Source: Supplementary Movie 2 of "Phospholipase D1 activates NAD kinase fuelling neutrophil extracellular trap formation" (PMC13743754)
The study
The authors isolate neutrophils from the blood of healthy human donors, activate them in culture, and use inhibitors to test how membrane lipid enzymes and metabolism contribute to the cells' responses.

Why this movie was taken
It belongs to a live-imaging set of five: unstimulated cells, cells given PMA alone (this movie), and cells given one of three inhibitors before PMA. PMA is a phorbol ester that directly activates protein kinase C; the paper's other assays use 50 nM, but the dose for this movie is not stated. Blue is Hoechst 33342, a DNA stain. The grey image appears to be transmitted light, though the paper does not say so. Single panel, confocal time lapse over 4 hours, 100 frames, so about 2.4 min apart if evenly spaced; no clock is printed. Scale bar 10 µm. The description lists two donors; which one is shown here is not stated.

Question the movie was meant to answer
What happens, if anything, to the shape of the cells and to their DNA during 4 hours with PMA, when, and in how many cells?

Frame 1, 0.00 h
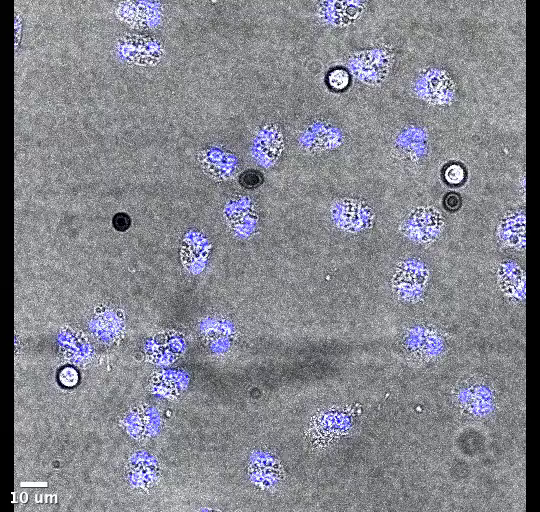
These are human blood neutrophils, short-lived phagocytes packed with granules of proteases and myeloperoxidase, with DNA held in a compact, lobed nucleus. PMA bypasses surface receptors and switches on protein kinase C directly. In other work this drives adhesion, degranulation and an NADPH oxidase burst. Over hours, elastase and myeloperoxidase can then help loosen the chromatin until the nuclear envelope and plasma membrane fail and DNA is released as a neutrophil extracellular trap (NET). The movie tests whether these cells take that path, when, and how many. Hoechst 33342 enters living cells, so it reports where DNA lies and how spread out it is, but not by itself whether the membrane has broken.

For now the roughly 27 cells in view look intact. Hoechst stays within each cell, often as two or more lobes separated by granular cytoplasm, and no DNA cloud lies outside. Most cells are about 15 µm long and already flattened, whereas the cells in the companion unstimulated movie stay round and about 9 µm wide. PMA has therefore probably already made them attach and spread; the delay after its addition is not given. The dark, Hoechst-negative discs are probably leftover red cells. The three bright, dark-rimmed spheres look more like rounded, unattached cells, as in the unstimulated movie, and the lower-left one carries weak Hoechst signal, so they are not clearly red cells.

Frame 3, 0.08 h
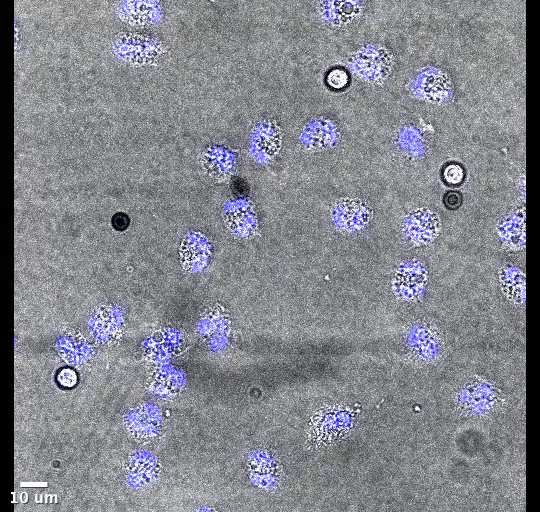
The neutrophils are alive and remodelling their edges, but they are not travelling: over 5 minutes most cell centres move only a micrometre or two. Small ruffles come and go at the margins. One appears below a cell in the central group and shrinks again, and another forms beside a cell with compact DNA. This is probably actin turnover in attached cells. PMA offers no gradient to follow, which would favour ruffling in place over directed crawling, but the movie does not show PKC activity.

Inside the cells, the nuclear lobes shift. In one cell of the central group, two distinct lobes become a single patch within about 2 minutes, while neighbours remain lobed. At this speed, lobes turning or sliding over one another is more likely than chromatin loosening. No Hoechst signal spreads outside a cell.

One probable red cell tilts and shifts about 5 µm to touch a neutrophil, while the other spheres hardly move. The neutrophils may be tugging it, but drift could also explain this.

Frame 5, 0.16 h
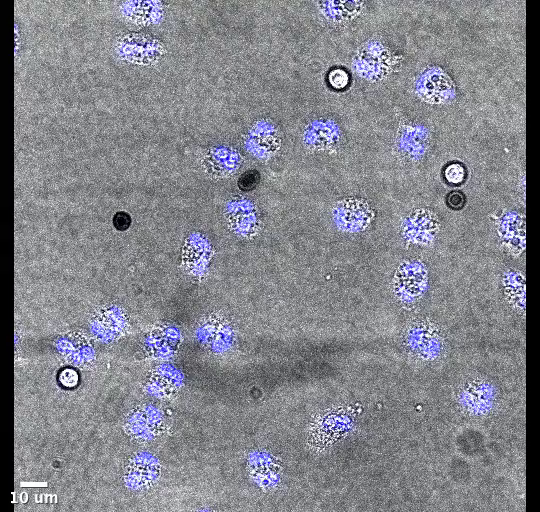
The neutrophils remain attached and keep remodelling their edges, with no sign yet of DNA release: Hoechst stays inside every cell and most cells hold their position. One cell near a smooth sphere builds a thin projection by 0.12 h that becomes a broader ruffle by 0.16 h, while the bright ruffle beside the compact-DNA cell collapses, so actin is probably still assembling and disassembling locally.

The nuclei still change shape reversibly. In one central cell, stacked lobes merge into one patch and then spread sideways with a notch between them, and several neighbours show distinct lobes. This supports lobes turning over rather than lasting chromatin loosening.

Round, clear-centred inclusions stand out in a few cells, most clearly in one that lay beside a ruffle at 0.12 h. They could be vacuoles or macropinosomes, or a shift in focus.

The tilted red cell, probably loosely held, has turned and separated from its neutrophil, which weakens the idea of sustained tugging.

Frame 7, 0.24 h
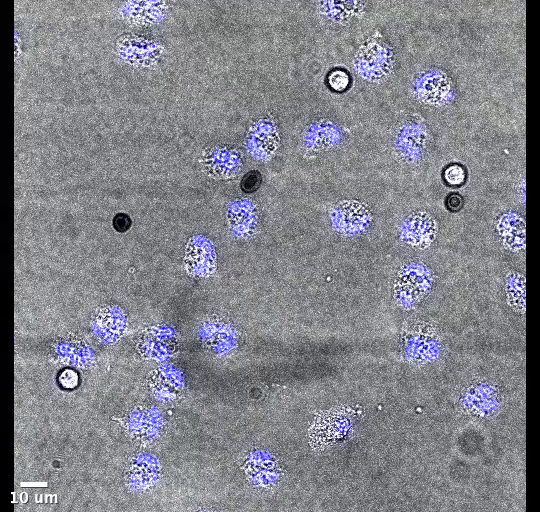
The neutrophils are still attached and intact, and each keeps shifting where it pushes out its edge. The cell beside a smooth sphere loses its ruffle by 0.20 h and raises a new projection on another side by 0.24 h. In the lower group, one cell's frill gives way to a spike on a different flank, and its neighbour's ruffle lasts only one frame. Protrusions that collapse and restart elsewhere suggest actin activity without stable front-rear polarity, as expected without a gradient, though actin itself is unlabelled.

Nuclear lobes keep rearranging: a cell in this group goes from three distinct lobes to two stacked bands, still separate. The elongated cell with compact DNA differs, its Hoechst patch shrinking over two successive frames toward one end of a granule-filled body. Its nucleus is probably turning or leaving the focal plane; condensation is possible, but this is opposite to the chromatin spreading that precedes NET release. No cell has released DNA.

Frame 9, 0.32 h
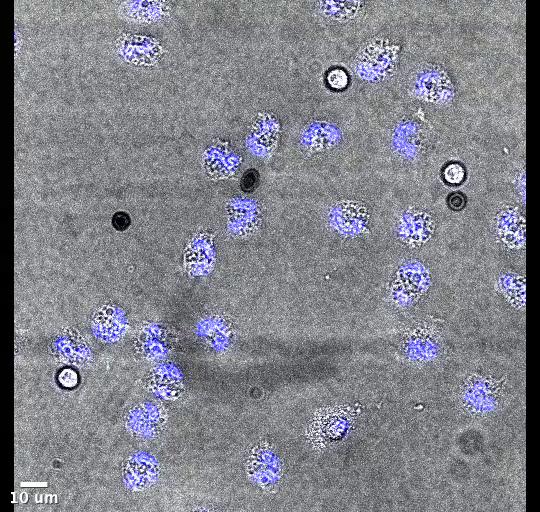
Some neutrophils are now briefly organising into a broad, granule-filled side and a nucleus-filled side, still without travelling far. The cell near the upper sphere turns its narrow projection into a ruffle and then a wide extension by 0.32 h, with Hoechst held at the opposite side. A cell near the bottom also widens its granular cytoplasm while its lobes lie to one side. Actin-driven spreading, with the nucleus displaced, probably explains this, and it is too brief to call stable polarity.

Nuclear lobes still reposition: the two stacked bands in the lower group swing into line, and a neighbour's lobes form an arch. In the elongated cell the Hoechst patch stops shrinking and looks rounder and slightly larger, with a dark rim, which favours turning or focus over progressive condensation.

A round inclusion about 2 µm wide becomes clear in one lower-group cell, perhaps a vacuole or macropinosome, though focus could also reveal it. No DNA has left any cell.

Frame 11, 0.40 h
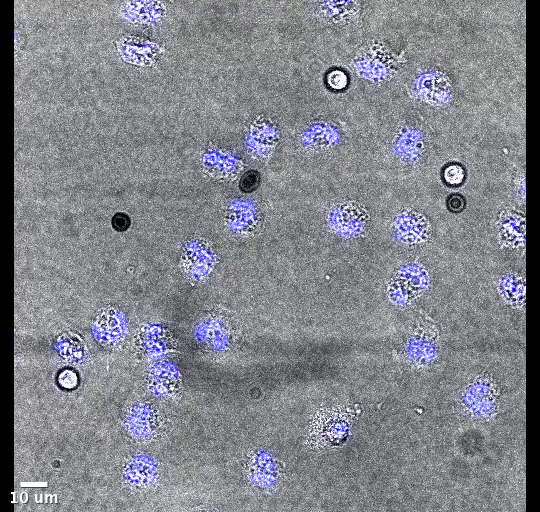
The neutrophils still turn local spreading on and off, and a few now hold a nucleus-to-one-side layout for several minutes. The cell near the upper sphere keeps its granular cytoplasm opposite the Hoechst-rich side through 0.40 h, and a cell on the right spreads its granular side into a thin, ruffled sheet. Actin-driven spreading probably explains both, but without net travel this is weak polarity. The bottom cell loses the layout as its lobes return to a stacked arrangement. Other ruffles are short-lived: one near the lower right stands out at 0.36 h and is gone by 0.40 h.

In the central group, one nucleus flattens into a band, then widens into a two-row patch, consistent with continuing lobe movement. The elongated cell's Hoechst patch stays small and rounded, so persistent compaction remains possible alongside orientation or focus.

The lower-group inclusion fades while a dark one appears beside another nucleus, suggesting vacuole turnover or focal shifts. No DNA has left any cell.

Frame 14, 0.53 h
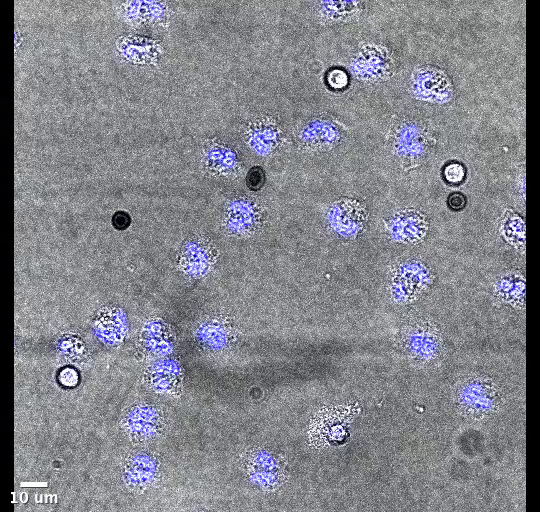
The neutrophils are still spreading in changing directions rather than committing to one front, and none has released DNA about half an hour in. The cell near the upper sphere pulls in its extension and its Hoechst returns closer to the middle, and the cell at lower right recentres its nucleus as its one-sided sheet becomes a more even fringe. Another right-hand cell raises a thin arc on one side at 0.48 h and one on the opposite side by 0.53 h. Only a central cell keeps its nucleus as a crescent around a granular sector throughout, so the layout can last without travel.

Lobes remain distinct in several cells: the bottom cell separates its DNA into two again, which argues against general chromatin decondensation.

The elongated cell diverges further. Its nuclear region becomes a refractile, dark-rimmed sphere about 7–8 µm wide, and its Hoechst falls in both area and brightness. A nucleus condensing in place, as in apoptosis, should stain more intensely, so this fits better with the nucleus and the cytoplasm around it rounding up and rising out of the confocal slice. Strong refraction through the bulge may also hide some of the stain.

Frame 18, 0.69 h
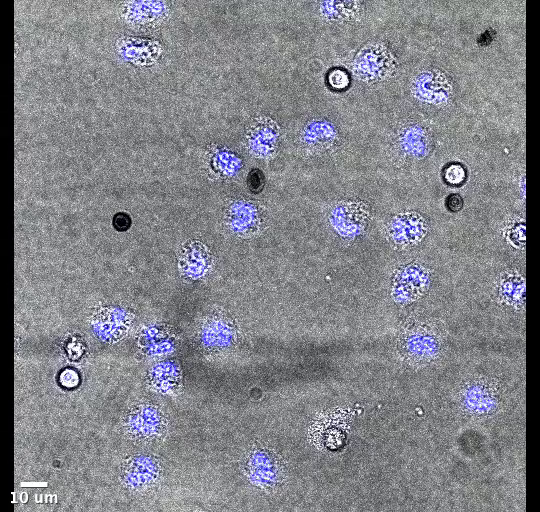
Most neutrophils stay attached and intact, but a few now depart from the common pattern. The small cell beside the lower-left sphere rounds up over about 10 minutes: its footprint shrinks, its body becomes bright and dark-rimmed, and its distinct Hoechst lobes almost vanish. It is probably losing adhesion and lifting its nucleus out of the focal plane. Early death is possible, but no DNA cloud appears outside it. A right-edge cell also becomes more refractile.

The elongated cell keeps its granular body while its dark-rimmed sphere shifts a few micrometres and turns grainy, with Hoechst even fainter. The grain weakens the captured red-cell idea, yet fading also fits poorly with simple DNA condensation, unless the nucleus has left focus.

Elsewhere, a ruffle bridges two lower-group neighbours at 0.65 h and withdraws by 0.69 h. The bottom cell's two lobes merge into one patch, possibly early lobe loss, but earlier mergers reversed, and other cells remain clearly lobed. No NET is visible.

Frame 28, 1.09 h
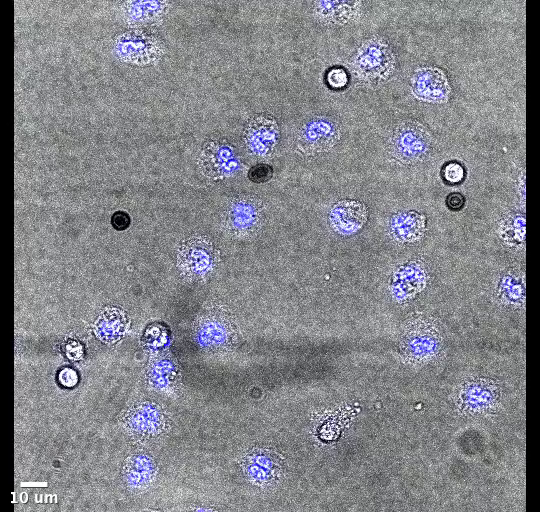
The neutrophils are diverging: most stay flattened with lobed nuclei, several round up for a while, and none releases DNA. In the lower group, one cell contracts gradually from about 0.8 h, brightens by 1.01 h and is a dark-rimmed sphere by 1.09 h, its Hoechst pressed to one side. The right-edge cell is a refractile sphere through about 0.97 h, then broadens with Hoechst visible again by 1.09 h, and the cell below and left of the central group contracts near 0.9 h and re-spreads. Cortical contraction with partial loss of adhesion probably explains this, and it can be reversed. The small cell that rounded earlier has not re-spread.

Many other cells draw their nuclei into a smaller, sharply lobed patch inside a widening pale granular fringe. The typical Hoechst footprint has shrunk by about a fifth since the start, to roughly 120 µm². In other work, PMA-treated cells narrow and grow taller by 30 min while the nucleus stays segmented (PMC10418979), so the nuclei have probably gathered upward rather than condensed. One cell, below the tilted red cell, is an exception: its lobes are already merging into a rounder, more even patch, possibly the first loosening.

The elongated cell narrows into a granular body with almost no Hoechst, probably because its nucleus is still raised out of the slice, without visible DNA release.

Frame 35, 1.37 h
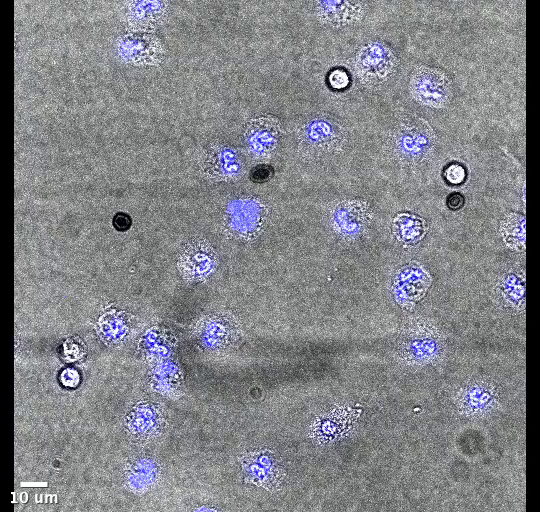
The first clear chromatin decondensation is now under way, in one neutrophil below the tilted red cell. Its Hoechst patch, already losing its lobes, becomes smooth, grows slowly to 1.21 h, then faster, from about 11 to 14 µm across by 1.37 h. Unlike earlier lobe mergers, this expansion persists. Granule proteases and histone modification probably loosen the chromatin. The DNA now nearly fills the cell and reaches the granular margin on one side, so the nuclear envelope may have failed, but no cloud extends clearly beyond the cell.

The lowest cell of the lower group may be following, its lobes blurring into a paler, broader patch from about 1.21 h. Most others remain lobed, so entry is asynchronous.

The recently rounded lower-group cell re-spreads with distinct lobes, which argues against early death. The elongated cell also broadens again and its Hoechst returns, so its nucleus was displaced rather than lost.

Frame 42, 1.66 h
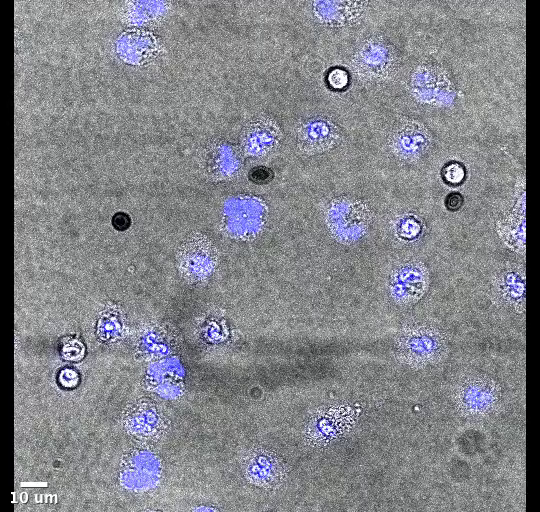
Chromatin loosening is now spreading through the population: roughly ten to twelve of about 27 neutrophils have smooth, broadened or nearly lobeless DNA, against one clear case before. The cells enter asynchronously. The lowest cell of the lower group, suspected earlier, is now convincing, its Hoechst widening to about 15 µm. The neutrophil left of the tilted red cell keeps two lobes to 1.45 h, then blurs into one patch by 1.62 h. As DNA spreads in the flat cells, Hoechst becomes more even but does not dim; the first responder's patch stains at least as strongly as before while covering about twice the area. More chromatin has probably come to lie flat within the confocal slice, or open chromatin binds more dye.

The first cell's DNA slows near 16 µm, its granular rim still present, so the plasma membrane or cortex probably confines it. In the central crescent cell and a lower-group neighbour, DNA swells around a granular pocket. Envelope failure is likely in the most expanded cells but unlabelled.

Other neutrophils instead contract around compact DNA, including one right of the crescent cell. No clear extracellular DNA cloud is visible, so these are not yet demonstrable NETs.

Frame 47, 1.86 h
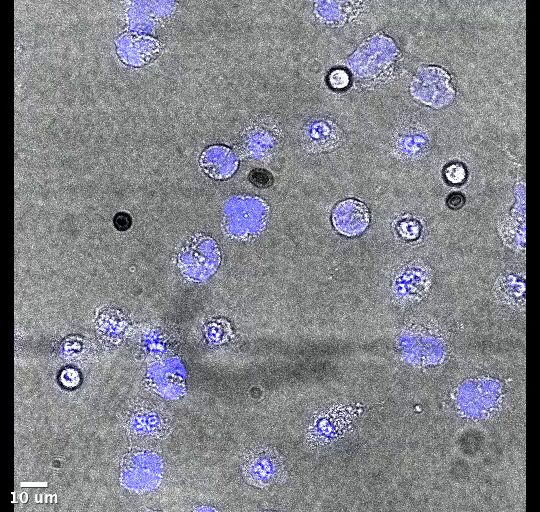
Several neutrophils have moved from slow chromatin loosening into rapid swelling, and DNA now fills most of the cell in about half the field. The cell by the upper sphere expands mainly between 1.70 and 1.78 h, its Hoechst patch growing from about 12 to 18 µm long and nearing 20 µm soon after; a cell at lower right and one above it follow at slightly different times. In other work, this phase is driven largely by the decondensed chromatin itself after nuclear envelope rupture.

Cells also begin to take on a crisp, circular rim. The cell at upper right and one at upper left do so first, by 1.70 h, before DNA has fully replaced their granular areas. The central cell keeps its DNA crescent until 1.82 h, then within one frame becomes a sharp-rimmed disc about 14 µm wide with paler Hoechst throughout, probably through loss of cytoskeletal support and perhaps of adhesion. The cell left of the tilted red cell rounds more gradually. Their crisp rims suggest that the surface still confines the DNA, as does the first cell's stalled spread, so NET release is not yet clear.

The small cell rounded since 0.69 h is re-spreading with visible lobes, which argues against early death.

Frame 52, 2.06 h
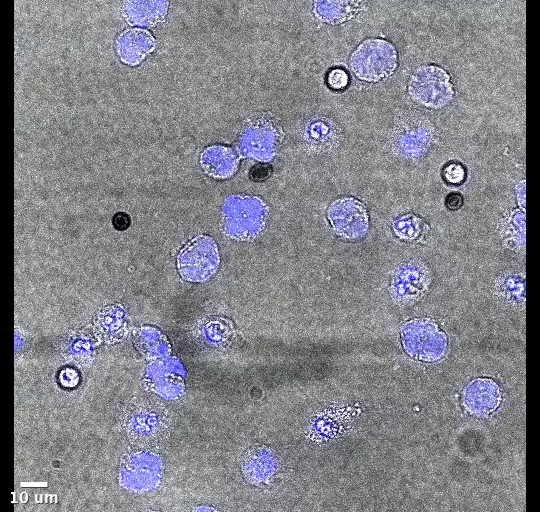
Rounding now follows chromatin swelling in several neutrophils, suggesting that loss of adhesion and cortical support is a later step on this path. The lower-right cell has DNA spread across about 17 µm until 1.90 h, then is a crisp-rimmed sphere about 14 µm wide by 1.94 h. The cell above it keeps swelling and rounds at about 1.98 h, while the cell by the upper sphere rounds more gradually. The smaller DNA footprint probably reflects the change in cell shape, not recompaction.

In the cell below and left of the first responder, DNA replaces most of the granular pocket by 1.98 h, so nuclear and cytoplasmic contents are probably mixing after envelope failure. New cells keep entering: the one above the tilted red cell expands from about 1.94 h, and a lower-group cell fills with DNA.

About nine neutrophils remain lobed. The contracted one right of the former crescent cell re-spreads, so contraction alone does not mark commitment. No DNA cloud is clear yet.

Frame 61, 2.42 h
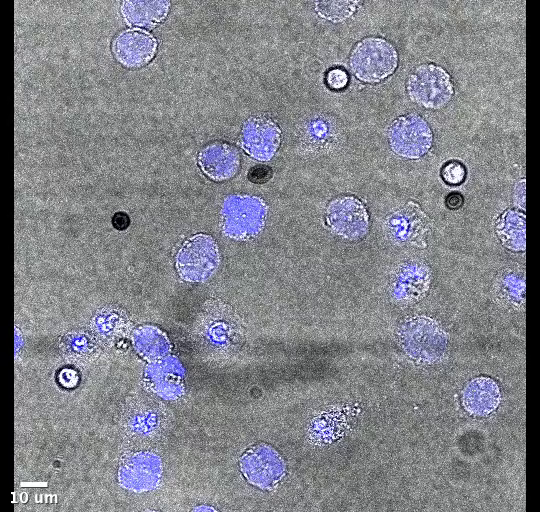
The neutrophils that have loosened their chromatin are now moving through swelling and rounding, and two are probably losing their surface barrier. Below the upper-right pair, a cell's DNA spreads from about 12 to 16 µm between 2.10 and 2.18 h, and the cell is a crisp-rimmed disc by 2.26 h. The bottom-centre cell follows almost together, while the cell above the tilted red cell stays flat, filled with DNA, until it rounds by 2.42 h. The first responder still has not rounded, so swelling does not set a fixed delay to rounding.

The first probable rupture is in a neutrophil partly outside the field, beyond the upper sphere: it becomes crisp-rimmed by 2.14–2.22 h, then within one frame, at 2.26 h, its Hoechst drops by about a third and its rim turns grainy. The right-hand cell, crisp-rimmed through 2.38 h, makes the same one-frame change at 2.42 h and gains a frayed, less distinct margin. Neighbours stay sharp, so plasma membrane rupture is more likely than a focus shift, but no broad DNA cloud has spread.

A right-edge cell blurs its lobes, so entry continues. About seven neutrophils still have compact or lobed DNA; the one right of the former crescent cell extends a ruffled sheet, so it remains alive and active.

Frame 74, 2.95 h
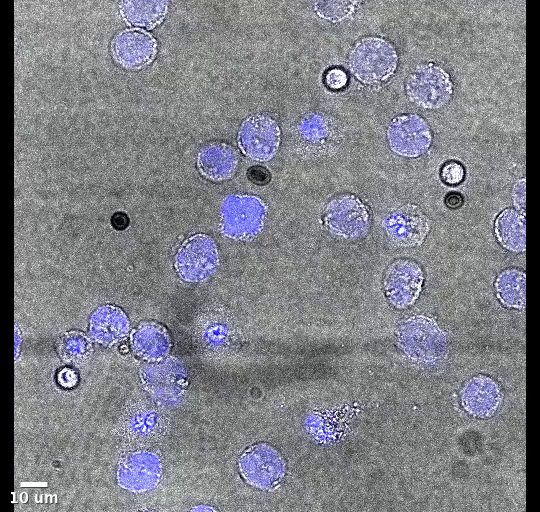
Late-entering neutrophils are now loosening their chromatin, and another cell is probably losing its plasma membrane barrier. In the upper-left part of the lower group, one cell keeps distinct lobes until 2.59 h, blurs them by about 2.7 h, then fills with DNA and rounds by 2.87–2.95 h. It took over two hours to enter but less than half an hour to complete the change, so the variable step is probably upstream of swelling. Its DNA-filled neighbour on the right has meanwhile become crisp and round, by about 2.5 h.

Directly below that neighbour, a flat, brightly stained cell abruptly loses about a third of its Hoechst intensity between 2.59 and 2.63 h as the stain widens slightly past a now indistinct margin. It never formed a crisp, round outline, so rounding is not required before probable rupture. The right-hand cell has stayed frayed, making a passing focus shift less likely. Neither shows a broad DNA cloud.

Three right-hand cells become crisp and round as DNA fills them, the cell right of the tilted red cell begins losing its lobes, and by 2.95 h so does the elongated, coarsely granular cell. About four neutrophils remain compact or lobed; the first responder remains flat.

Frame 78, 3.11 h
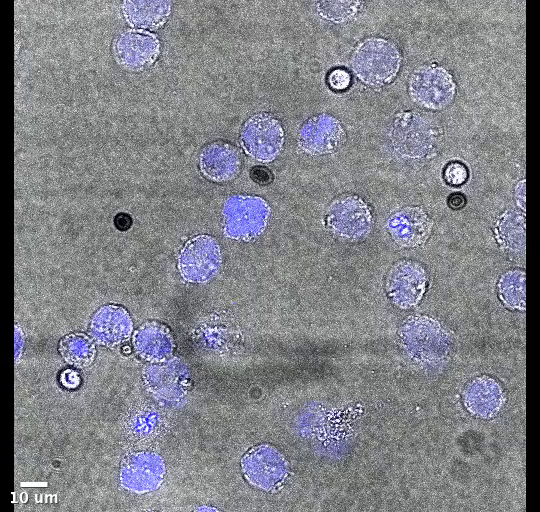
The clearest DNA release so far is under way in the elongated, coarsely granular cell between the bottom-centre and lower-right neutrophils, the one whose nucleus disappeared into a refractile bulge and returned during the first hour and a half. Its Hoechst patch blurs and pales from about 3.03 h, then by 3.11 h extends as faint lobes on two sides of a persistent granule clump, widening from about 14 to 22 µm. Decondensed chromatin has probably escaped through a ruptured membrane. This cell formed no crisp, round outline first, which supports rounding being dispensable, although its coarse granules set it apart from its neighbours.

Two rounded cells probably rupture almost together. The one below the upper-right pair keeps its sharp rim to 3.03 h, then within one frame loses half its Hoechst intensity and becomes frayed; a right-edge cell changes similarly. Neighbours stay sharp, so a general focus shift is unlikely. Both keep their DNA nearby, perhaps as a swollen gel.

The cell right of the tilted red cell fills with DNA and starts to round. Two cells remain clearly lobed and the one right of the lower group stays compact; the small cell by the lower-left sphere may be starting to loosen. The first responder is still flat.

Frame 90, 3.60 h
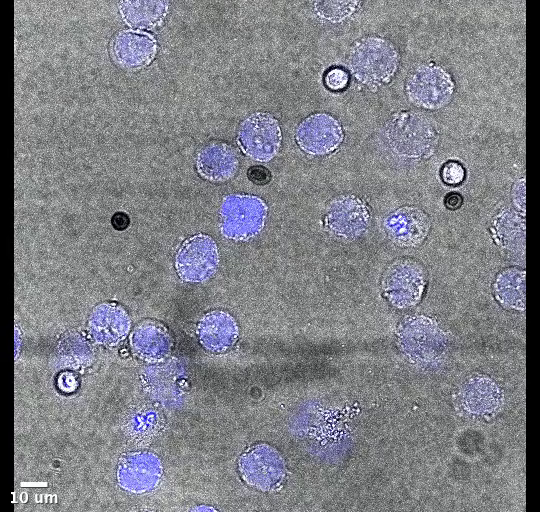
The last neutrophils to enter are finishing chromatin swelling quickly, and one goes on to probable rupture within this interval. The small cell by the lower-left sphere was indeed loosening: DNA fills it by about 3.27 h, it stays a crisp-rimmed sphere through 3.52 h, then by 3.60 h its rim is lost and its Hoechst is pale and diffuse. Its neighbours stay sharp, so membrane failure is more likely than a focus change. The flat granular cell right of the lower group expands its DNA from 3.19 h and is a sphere by 3.35 h, so late entry does not slow the later steps.

The lower-right sphere also pales, widens and frays by 3.60 h, probably rupturing about 1.7 h after rounding. Rounding therefore does not set the time of rupture.

DNA already released by the granule-rich cell stays beside its granules, as a cohesive chromatin gel might. Two cells keep clear lobes, and the first responder stays flat and brightly stained.

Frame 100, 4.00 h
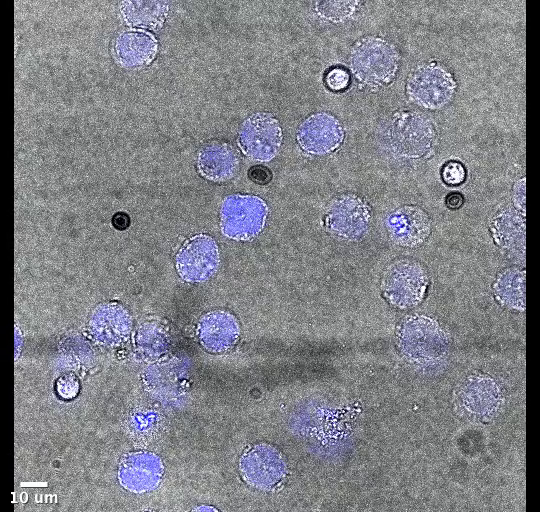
Most of the neutrophils have reached a plateau of swollen but still contained DNA, while one more probably loses its surface barrier. This is the lower-group cell that filled with DNA and became round by about 2.5 h, just above the flat neighbour that paled earlier. It stays crisp through 3.92 h, then at 3.96 h its rim is broken and its Hoechst is paler and grainy, and this persists at 4.00 h while the round cells on either side stay sharp. This suggests abrupt membrane failure about an hour and a half after rounding, against minutes in some cells, though it rests on the last two frames.

DNA from the ruptured cells stays close by, including beside the granule clump, consistent with cohesive chromatin in still medium. Two cells keep compact lobes, one still changing shape, so they have not entered this path. The first responder remains flat and brightly stained.

By 4 hours nearly all of the roughly 27 cells have decondensed their chromatin, but only about nine have probably ruptured. Without a membrane-impermeant dye, that count is provisional.

